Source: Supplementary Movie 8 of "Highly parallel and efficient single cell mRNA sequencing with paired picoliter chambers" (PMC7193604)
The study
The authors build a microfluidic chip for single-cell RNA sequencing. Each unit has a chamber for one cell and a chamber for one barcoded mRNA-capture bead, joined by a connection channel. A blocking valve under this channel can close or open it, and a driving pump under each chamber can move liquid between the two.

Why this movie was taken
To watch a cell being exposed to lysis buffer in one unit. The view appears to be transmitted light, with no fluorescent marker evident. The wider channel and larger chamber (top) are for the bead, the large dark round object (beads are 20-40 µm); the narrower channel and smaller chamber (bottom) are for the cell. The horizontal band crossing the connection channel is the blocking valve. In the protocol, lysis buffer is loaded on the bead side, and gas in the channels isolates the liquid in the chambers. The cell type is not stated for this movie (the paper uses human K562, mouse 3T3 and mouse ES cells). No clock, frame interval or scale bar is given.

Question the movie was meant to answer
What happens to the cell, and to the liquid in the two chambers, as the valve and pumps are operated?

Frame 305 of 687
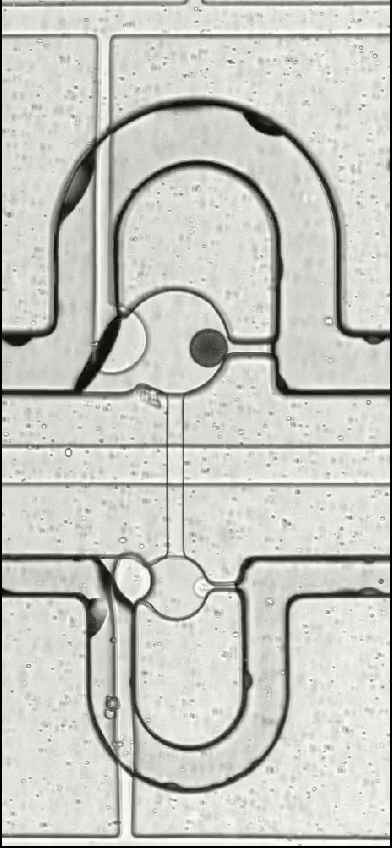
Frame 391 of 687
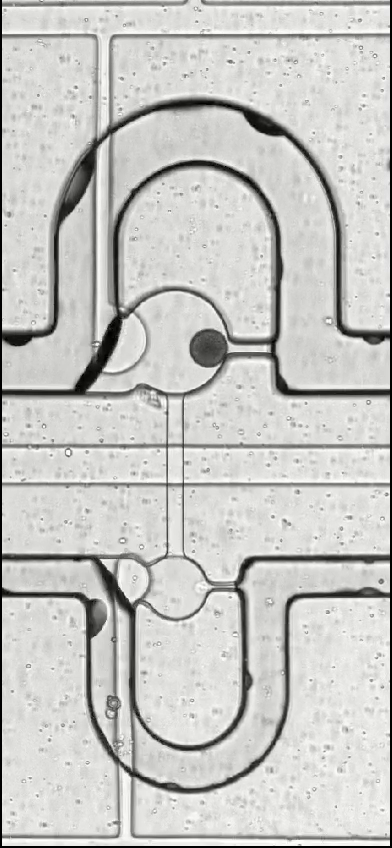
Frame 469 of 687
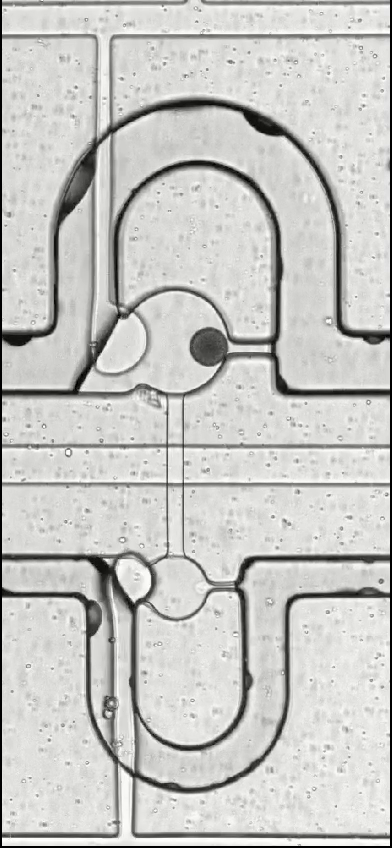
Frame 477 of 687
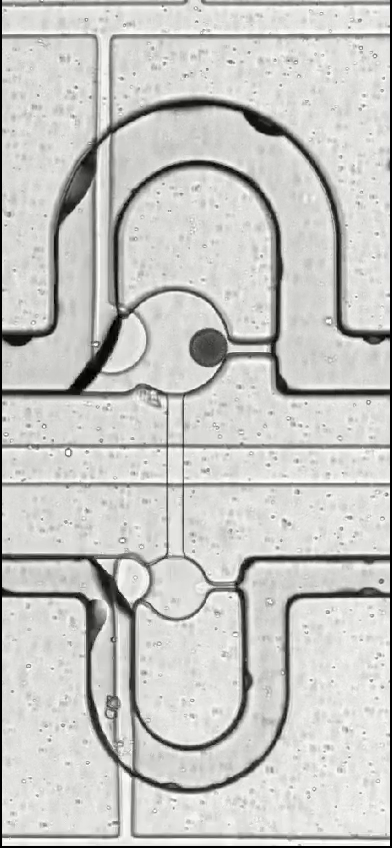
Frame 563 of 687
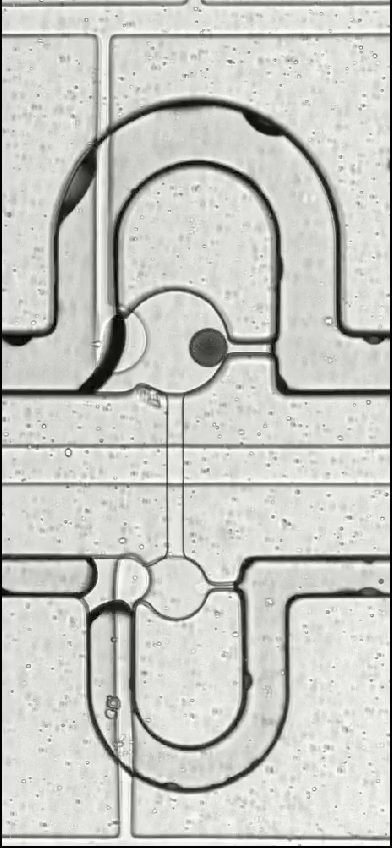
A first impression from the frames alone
Lysis runs in two phases: fast loss of edge contrast without swelling, then a pale core that lasts about 300 frames. Seen: the dark edge weakens first, with no swelling, bleb or burst, while granular interior texture remains. A slightly narrower pale body then persists through several violent strokes and breaks into faint specks only by about frame 620. Established: mild detergents can extract soluble cytoplasm while leaving nuclei or detergent-resistant cytoskeleton. Inference: cytoplasmic RNA may leave well before nuclear RNA. If so, closing the valve or swapping beads between phases could separate cytoplasmic and nuclear transcripts from one cell. The identity of the core is unknown, and loss of refractive contrast does not by itself measure RNA release.

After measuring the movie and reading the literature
Trapped cell fades in stages during detergent lysis
In the one cell filmed, the dark outline fades by half within about 25 frames of detergent reaching it while the inside looks nearly the same; the inner granules then disappear and a smooth pale body shrinks and fades about 300 frames later, but nothing tests whether that body is a nucleus or when RNA leaves.

The decisive tests cannot be run here: nothing stains DNA, actin, membrane or RNA, and only one cell (1 of 1) is filmed lysing. None of the five other movies opened shows real lysis. Whether the pale remnant is a nucleus, and whether RNA leaves in stages, is therefore untested.

What is seen is an order of loss. After the stroke at frame 299, the contrast of the dark edge falls from about 1.0 to 0.5 of baseline by frame 325. The interior pattern keeps about 85% of its amplitude, and fixed background specks keep 99-101%. The cell does not swell: bright radius drops from 9.0 to 8.2 px, with no bleb or burst.

The "core" needs correcting. The granular interior does not persist for 300 frames. From frame 339 its original arrangement decays, and after about 400 it matches no better than the nearly empty trap does, even when shift, rotation and scaling are allowed. Granules remain visible at 437, so some may have moved before dissolving. From about 465 a smooth pale body remains, shrinking to 7.2 px and fading at 611-635. Its gradual shrinkage gives no sign of a discrete inner boundary.

Some measurements speak against a tidy account. Interior brightness first dips to about 0.7, then rises to 1.34, so it does not track material. Pumping matters for texture, which is stable in the standstill at 319-337 and falls when strokes resume; the rim shows no such difference, and fades fastest in 307-317, mostly with the pumps still. Bead-pump-only periods disagree with each other. Dosing or stirring may thus shape the granule stage without explaining the edge stage. I put ordered solubilisation at about 55%.

The buffer contains Sarkosyl, an anionic detergent; other anionic detergents are used to disrupt nuclei. That argues against assuming a durable nucleus, though a remnant about 13 um wide is a plausible size.

The paper reports complete lysis within 2 min and shows seven stills of this unit, without stages; Fig. 1d is a schematic. The nearest work opened separates cytosolic RNA from nuclear DNA in trapped cells with two buffers, and SINC-seq already sequences nuclear and cytoplasmic RNA from one cell. What is left as new is the unstained order and timing in one Sarkosyl buffer, in one cell. DNA and membrane stains under continuous versus paused pumping, with intronic read fractions from early and late stops, would decide it.

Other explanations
1. Timing set mainly by pump dosing or mechanical stirring (about 25% as whole explanation, likely contributor). FOR: texture is stable in the 319-337 standstill (+0.05 +/- 0.03 per 100 frames) and falls at -0.78 +/- 0.06 when strokes resume; over 250 frames pass after valve opening without fading. AGAINST: the rim falls fastest in 307-317, mostly with pumps still; its later slope is the same still or pumped; bead-pump-only periods disagree.
2. The last body is the nucleus (about 30%, compatible with the best explanation, untested). FOR: about 13 um is plausible. AGAINST: radius changes continuously from 9.0 to 7.2 px; no DNA marker; buffer is 0.16% Sarkosyl, anionic, and the anionic detergents SDS and deoxycholate are used to disrupt nuclei.
3. Refractive-index change of the medium (about 10% as main cause). FOR: onset follows the stroke at 299. AGAINST: interior pattern is spared while the edge fades over about 20 frames.
4. Focus, gain or compression artefact (<5%). AGAINST: specks 0.99-1.01.

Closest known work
NEAREST: PMC5591254 (passages opened): trapped single cells lysed in two stages on chip; Triton X-100 releases cytosolic RNA, the nucleus stays in the trap, a second protease-containing buffer lyses it; brightfield plus calcein/YOYO-1. Same: trapped cell, ordered lysis, RNA split. Differs: two buffers and DNA stain; here one Sarkosyl buffer, unstained. Left as new: only the unstained optical order and timing in one buffer, in one cell.
PMC5989370, SINC-seq (passages opened): trap plus electrical lysis, nuclear and cytoplasmic RNA sequenced from the same K562 cell; it already achieves the proposed use.
PMC5764185, (sc)2WB (passages opened): non-ionic detergents leave nuclei intact, anionic SDS and deoxycholate disrupt them.
PMC3279217 (passages opened): single HeLa cells in microwells, Triton lysis, gradual calcein loss, complete at 12 s. Differs: no edge/interior time course in the passages read.
PMC12697769, VacTrap (search opening only): detergent cytoplasmic lysis, then nucleus retrieval.

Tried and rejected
First radial fit locked on the rim (redone). Interior SD too noisy to date texture loss, so a pre-lysis template was used. Drift and gain rejected. My first-draft claim that the rim plateau and its resumption track the pumps failed the slope test and is withdrawn; only texture shows it. My first-draft statement that granules are gone by 465 is narrowed: their original arrangement is lost, and movement is not excluded. Time per frame cannot be measured; if the file spans the paper's 2 min evenly, the fast phase is about 4 s and the remnant lasts nearly 1 min (inference). Specks near frame 620 are at the noise limit.

